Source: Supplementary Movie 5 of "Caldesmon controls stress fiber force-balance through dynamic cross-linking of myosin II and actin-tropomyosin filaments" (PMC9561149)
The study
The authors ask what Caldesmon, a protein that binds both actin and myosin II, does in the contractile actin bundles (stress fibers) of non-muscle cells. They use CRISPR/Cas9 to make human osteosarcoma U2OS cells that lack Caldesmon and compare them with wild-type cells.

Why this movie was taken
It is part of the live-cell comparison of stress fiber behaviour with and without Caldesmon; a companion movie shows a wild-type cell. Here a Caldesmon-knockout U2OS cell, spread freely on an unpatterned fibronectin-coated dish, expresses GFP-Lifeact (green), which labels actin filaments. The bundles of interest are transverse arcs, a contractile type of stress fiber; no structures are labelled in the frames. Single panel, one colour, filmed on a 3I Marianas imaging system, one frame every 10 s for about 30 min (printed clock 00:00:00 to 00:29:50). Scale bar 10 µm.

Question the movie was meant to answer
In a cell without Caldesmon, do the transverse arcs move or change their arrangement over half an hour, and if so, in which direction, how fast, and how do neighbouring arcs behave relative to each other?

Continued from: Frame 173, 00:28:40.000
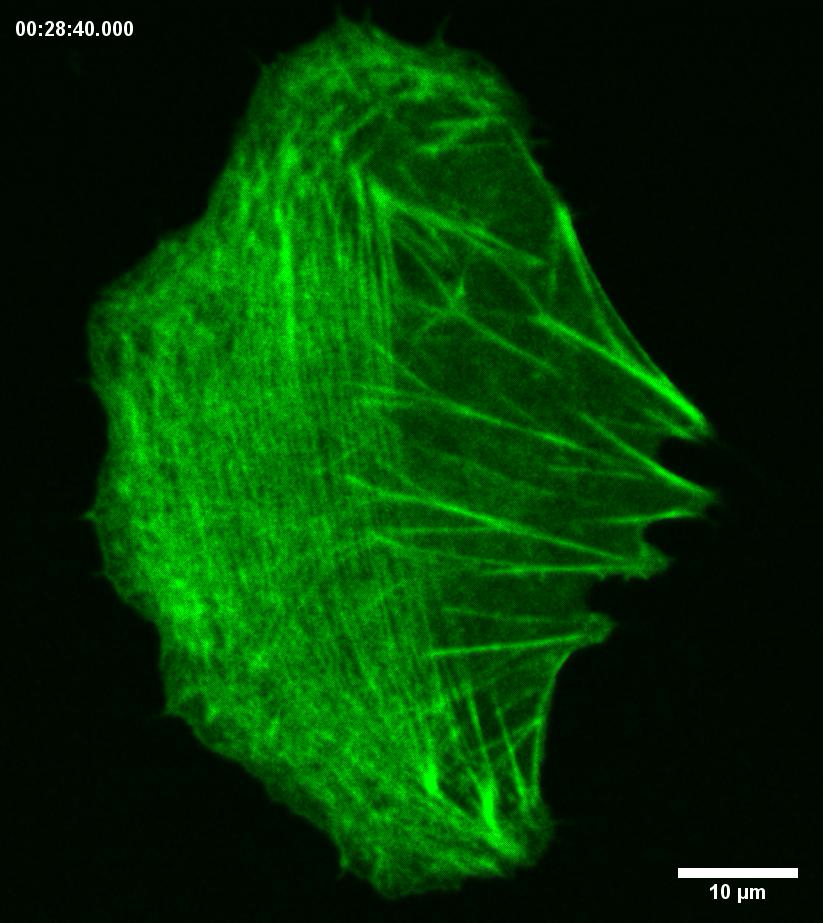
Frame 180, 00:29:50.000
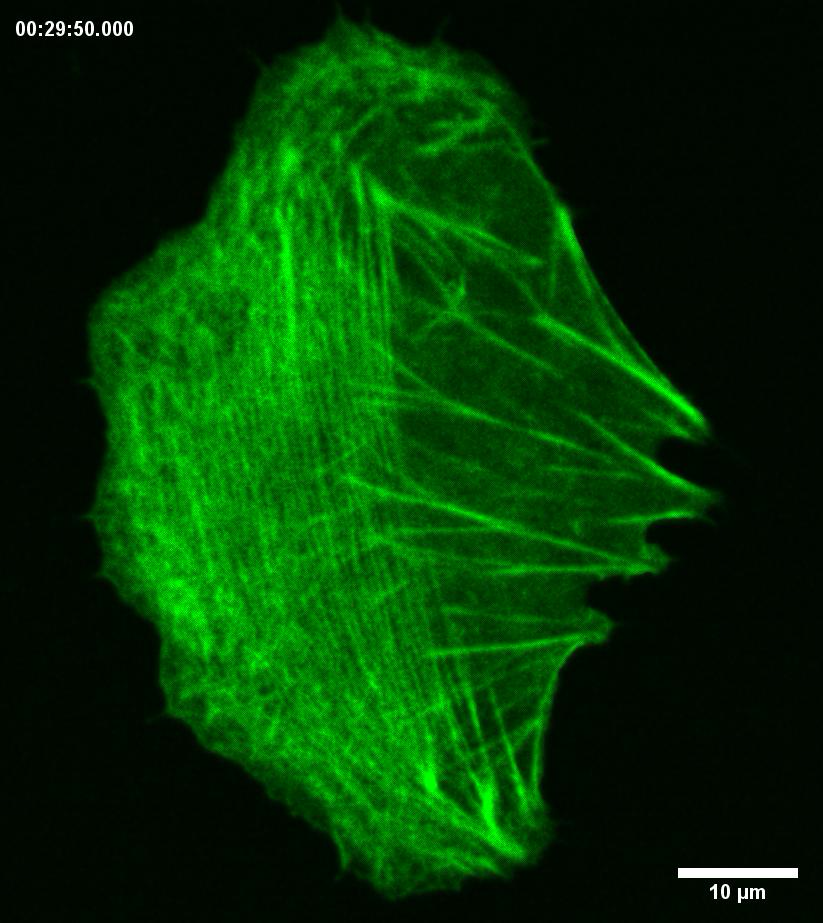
The arc field ends the half hour still made of many thin bundles side by side, but most of them have moved. In the middle of the lamella, arcs lie about 2 to 3.5 µm closer to the cell centre than at the start, an average of 0.07 to 0.12 µm/min. The innermost have moved only 0.25 to 1.2 µm, so the inner part of the field has been squeezed by roughly a third, with few possible fusions. Over these last 70 s, arcs in the middle and lower lamella stand out more clearly, with gaps still between neighbours. They sharpen together across several micrometres with almost no shift in position, so a small focus change is as likely as real clearing of loose filaments, and the cleaner inner arcs I described at 21:00 may partly share that cause.

The straight fibers opposite hold, while the central node again grows a short forked arm, so the cortex is still remodelling.

This cell can therefore align actin into arcs and move them slowly inward without Caldesmon, but rarely merges them. Weak actin–myosin coupling would explain that; resistance at the inner border could too. Separating them needs more cells of both genotypes plus myosin and force measurements.

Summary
In this Caldesmon-knockout U2OS cell, actin assembles near the broad edge and gathers into many thin arcs that flow slowly toward the cell centre, side by side, and seldom merge. In wild-type cells, arcs flow inward and fuse into thicker bundles that exert more force [PMC4714978]. The parallel arcs were already present at 00:00. Flow was fastest in the first ten minutes and slowed later. Arcs in the middle of the lamella travelled 2 to 3.5 µm, while the innermost braked beside the sparse central region, so the arcs closed up there. By 05:40 the dense actin fan at the lower corner was thinning, and by 13:20 it had opened further into separate bundles. Behind the broad edge, loose actin aligned into streaks (09:30 to 13:20), loosened (17:10), and re-formed and loosened again by 21:00 and by 28:40. One upper-lamella bundle became longer and more continuous late in the movie. The straight fibers on the concave side mostly persisted, though one thin strand swung sideways by about 2 µm early on and three of the four tips shifted by 1 to 2 µm. Weak actin–myosin coupling is a plausible cause of the slow flow and rare fusion; resistance at the inner border is another.

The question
Largely answered for this cell. The arcs move inward, toward the cell centre. Speed depends on position: roughly 0.02 to 0.06 µm/min in much of the outer lamella, about 0.07 to 0.12 µm/min in the middle (up to about 0.16 in the first ten minutes), and 0.01 to 0.04 µm/min at the inner border. Neighbours travel together, parallel and in order. Because outer arcs catch up with the braked inner ones, gaps there shrink by about a third to two fifths, yet most arcs stay distinct. In the companion wild-type cell, the outer lamella flows at about 0.15 to 0.2 µm/min and the middle at about 0.1 to 0.15, so the knockout cell is slower, most clearly near the front. Tracing arcs in the same way, about two fifths converge on a neighbour in the wild-type cell and about one fifth here; several of those may be fading rather than fusion. One cell of each kind, without myosin or force data, cannot show that Caldesmon loss is the cause.

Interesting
First, speed and fusion may be separate defects. Arcs here crowd together yet stay apart, so slow delivery alone does not explain the lack of thick bundles. In U2OS cells without myosin-18B, flow on glass is faster but arcs also coalesce less [PMC7109629]. Caldesmon could therefore help neighbouring arcs join. I am sure of the crowding, not the cause. Imaging myosin light chain with Lifeact in knockout and Caldesmon-rescued cells would show whether myosin filaments line up between adjacent arcs.

Second, actin behind the broad edge repeatedly aligns and then loosens, about every five minutes. This could mean bundles form but are not stabilised. Confidence is moderate, because the swings are modest and focus can mimic loosening, although the straight fibers do not sharpen and blur in step. TIRF imaging with myosin light chain would test whether loosening follows myosin loss.

Third, the attachments on the concave side behave differently: the two lower tips and nearby membrane spread outward by 1 to 2 µm, while the second tip from the top draws back by about 2 µm. Low or uneven tension could explain this, but adhesion turnover could too. I am fairly sure of the shifts, not the cause. Paxillin imaging with traction force microscopy, plus laser cutting of single fibers, would separate them.

